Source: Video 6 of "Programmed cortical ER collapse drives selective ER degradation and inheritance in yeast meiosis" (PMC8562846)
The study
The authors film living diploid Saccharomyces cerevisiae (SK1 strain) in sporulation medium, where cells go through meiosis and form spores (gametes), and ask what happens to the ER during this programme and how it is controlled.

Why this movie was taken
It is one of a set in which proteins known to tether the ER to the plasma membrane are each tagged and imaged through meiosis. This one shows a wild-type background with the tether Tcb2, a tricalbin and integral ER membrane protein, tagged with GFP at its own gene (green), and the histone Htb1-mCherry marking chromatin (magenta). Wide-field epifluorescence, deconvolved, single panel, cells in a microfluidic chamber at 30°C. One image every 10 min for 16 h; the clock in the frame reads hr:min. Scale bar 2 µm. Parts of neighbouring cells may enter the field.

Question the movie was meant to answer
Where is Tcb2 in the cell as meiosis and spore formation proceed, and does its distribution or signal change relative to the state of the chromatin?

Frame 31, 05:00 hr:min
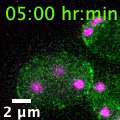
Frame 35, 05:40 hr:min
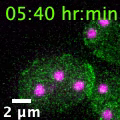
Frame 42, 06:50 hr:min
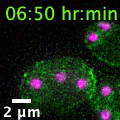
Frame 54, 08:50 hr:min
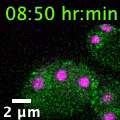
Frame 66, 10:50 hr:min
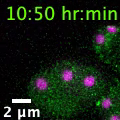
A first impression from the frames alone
Cortical Tcb2 collapses about seven hours after meiosis II, and the dark zone may start to fill before the rim is gone. Seen: after a long plateau the beaded edge arc and the far rim drop sharply between 08:20 and 08:30, and only dots remain by 08:50–09:10, while the three spore nuclei stay intact and in order. The zone beneath the nuclei is dark at 07:40 but already hazy at 08:10, when the edge arc is still visible. Known: in sporulating yeast, vacuolar lysis destroys mother-cell material outside the spores, and GFP partly survives the proteases. Inference: the dark zone is the mother vacuole. It either receives GFP-bearing ER before it opens, or leaks first and attacks the cortical ER afterwards. The order would separate delivery to the vacuole from attack by released proteases. The vacuole is unmarked, and defocus could contribute.

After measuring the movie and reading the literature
Cortical ER protein vanishes as mother cell clears
About seven hours after the second meiotic division the ER protein Tcb2 at the mother cell edge disappears while a dark zone, probably the vacuole, fills with haze; the paper already reports this loss and links it to vacuole lysis, and the hint that haze comes first, seen in one cell, did not repeat in three others.

Two limits come first. The vacuole is not marked in this movie, so its lysis is not tested here. In the one movie with a marker that I measured (V10, Ist2 with Vph1), the Ist2 edge broke down in a 30-min step, but my Vph1 ratio fell only one to three frames later. The link to lysis therefore rests on the paper's own scoring.

After meiosis II, yeast packages nuclei into spores and destroys the rest of the mother cell. Tcb2, an ER protein bound to the mother's plasma membrane, stays outside the spores. The question was whether its late disappearance is real, and whether a dark zone fills first.

The disappearance is real in this cell. The edge arc holds at 135 ± 8, is 131 in frames 49-51, drops to 110 at frame 52 and reaches 62-77 by frames 56-59. It is a decline over 50-60 min beginning with a step at 08:30. The dark zone is flat at 34 ± 2, steps to 47 at frames 49-51, and levels near 60-65. Nuclear width and the upper neighbour are steady, so focus or lamp changes are unlikely.

Haze leads by about 30 min here (range 0 to 60). The lead is fragile: the whole cell brightens at frame 49, partly because frame 48 was dim. It also does not clearly repeat: 0 of 3 other cells at the same interval. One is equal at half-change after a slight, unstable lead of haze, and two have the rim slightly ahead.

The best explanation is vacuole lysis. Rim loss goes with interior brightening in 5 of 5 cells that lose the rim. In one Tcb1 cell the dark zone never fills and no collapse occurs to 16 h, though the rim declines slowly. The paper reports an abrupt decrease of all four tethers, citing this video, and coincidence with lysis in 100 cells for Tcb3 or Ist2 (figures). King et al. showed the same for nuclear pores and aggregates.

Seen: rim loss and brightening. Untested: that the zone is the vacuole, that proteases act, and why haze came first. Gradual delivery by autophagy fits poorly because the zone is flat for over two hours and then jumps, although blots show free GFP hours earlier. A green spot with a transient histone signal vanishes in the same window; an unpackaged nucleus is a guess.

Verdict: the observation holds, the event is already published, and the ordering rests on one cell. Minute-scale imaging with a vacuole marker in many cells would settle it.

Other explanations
1. Defocus or drift: nuclear width constant, neighbour steady, source panels are maximum projections of three central slices, rim never returns; cortex leaving the slices is not excluded. About 4%. 2. Bleaching: a step with rising interior argues against, though the slow V5 rim decline may include bleaching. About 2%. 3. Delivery of GFP by autophagy to an intact vacuole before lysis: for, free GFP from tagged ER proteins appears hours before, in blots (Fig. S4 F-H, S5 I); against, the dark zone is flat at 31-37 from frame 34 to 48, then jumps. About 10% for the haze lead. 4. Untethering of Tcb2, or mother-cell breakdown without lysis: not excluded here, since no marker is present and V10 Vph1 did not disperse at the same frame by my measure. About 9%. 5. Haze as blur from the dissolving spot: the spot is still brightening (102 to 137) when haze steps up; it may contribute after frame 52.

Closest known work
Nearest: PMC8562846 (source, opened): same event, protein class and movie; differs in 30-min vacuole sampling and in giving no order of haze and rim. What is left as new is only that order, in one cell. PMC6711709 (King et al. 2019, opened): nuclear pores (n = 141 cells) and aggregates cleared coincident with vacuolar lysis, other cargo; it cites Eastwood 2012 for unpackaged nuclei, which might fit the red-green spot. PMC13720134 (opened): cites the source on ER autophagy; the passages returned do not address this order. Eastwood et al. 2012 was not found in the searches and was not read.

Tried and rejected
Against my reading: (a) V10 Vph1 did not disperse in the frame where Ist2 was lost, by two measures; my earlier by-eye statement of coincidence is withdrawn. (b) V10 Ist2 rim percentile partly rebounds, 137 to 156-161 at frames 19-20, probably spore rims. (c) The V5 rim does decline, slowly, and the paper cites that video for an abrupt decrease that I do not see in its main cell. (d) Order in other cells is mixed: V4 haze is slightly ahead at frames 55-59 (0.26/0.01 to 0.40/0.32) but equal at half-change (0.59/0.58, frame 60), with an unstable baseline; V7 left and right have the rim slightly ahead (0.13/0.28 at 55; 0.08/0.25 at 48). Haze in those cells may include spore-made protein. Source text and figures were opened before the final timing measurements, so these were not blind. Pixel sets in a check came from pre and post averages, transition excluded. No sign of repeated frames: background noise correlation 0.13-0.45.

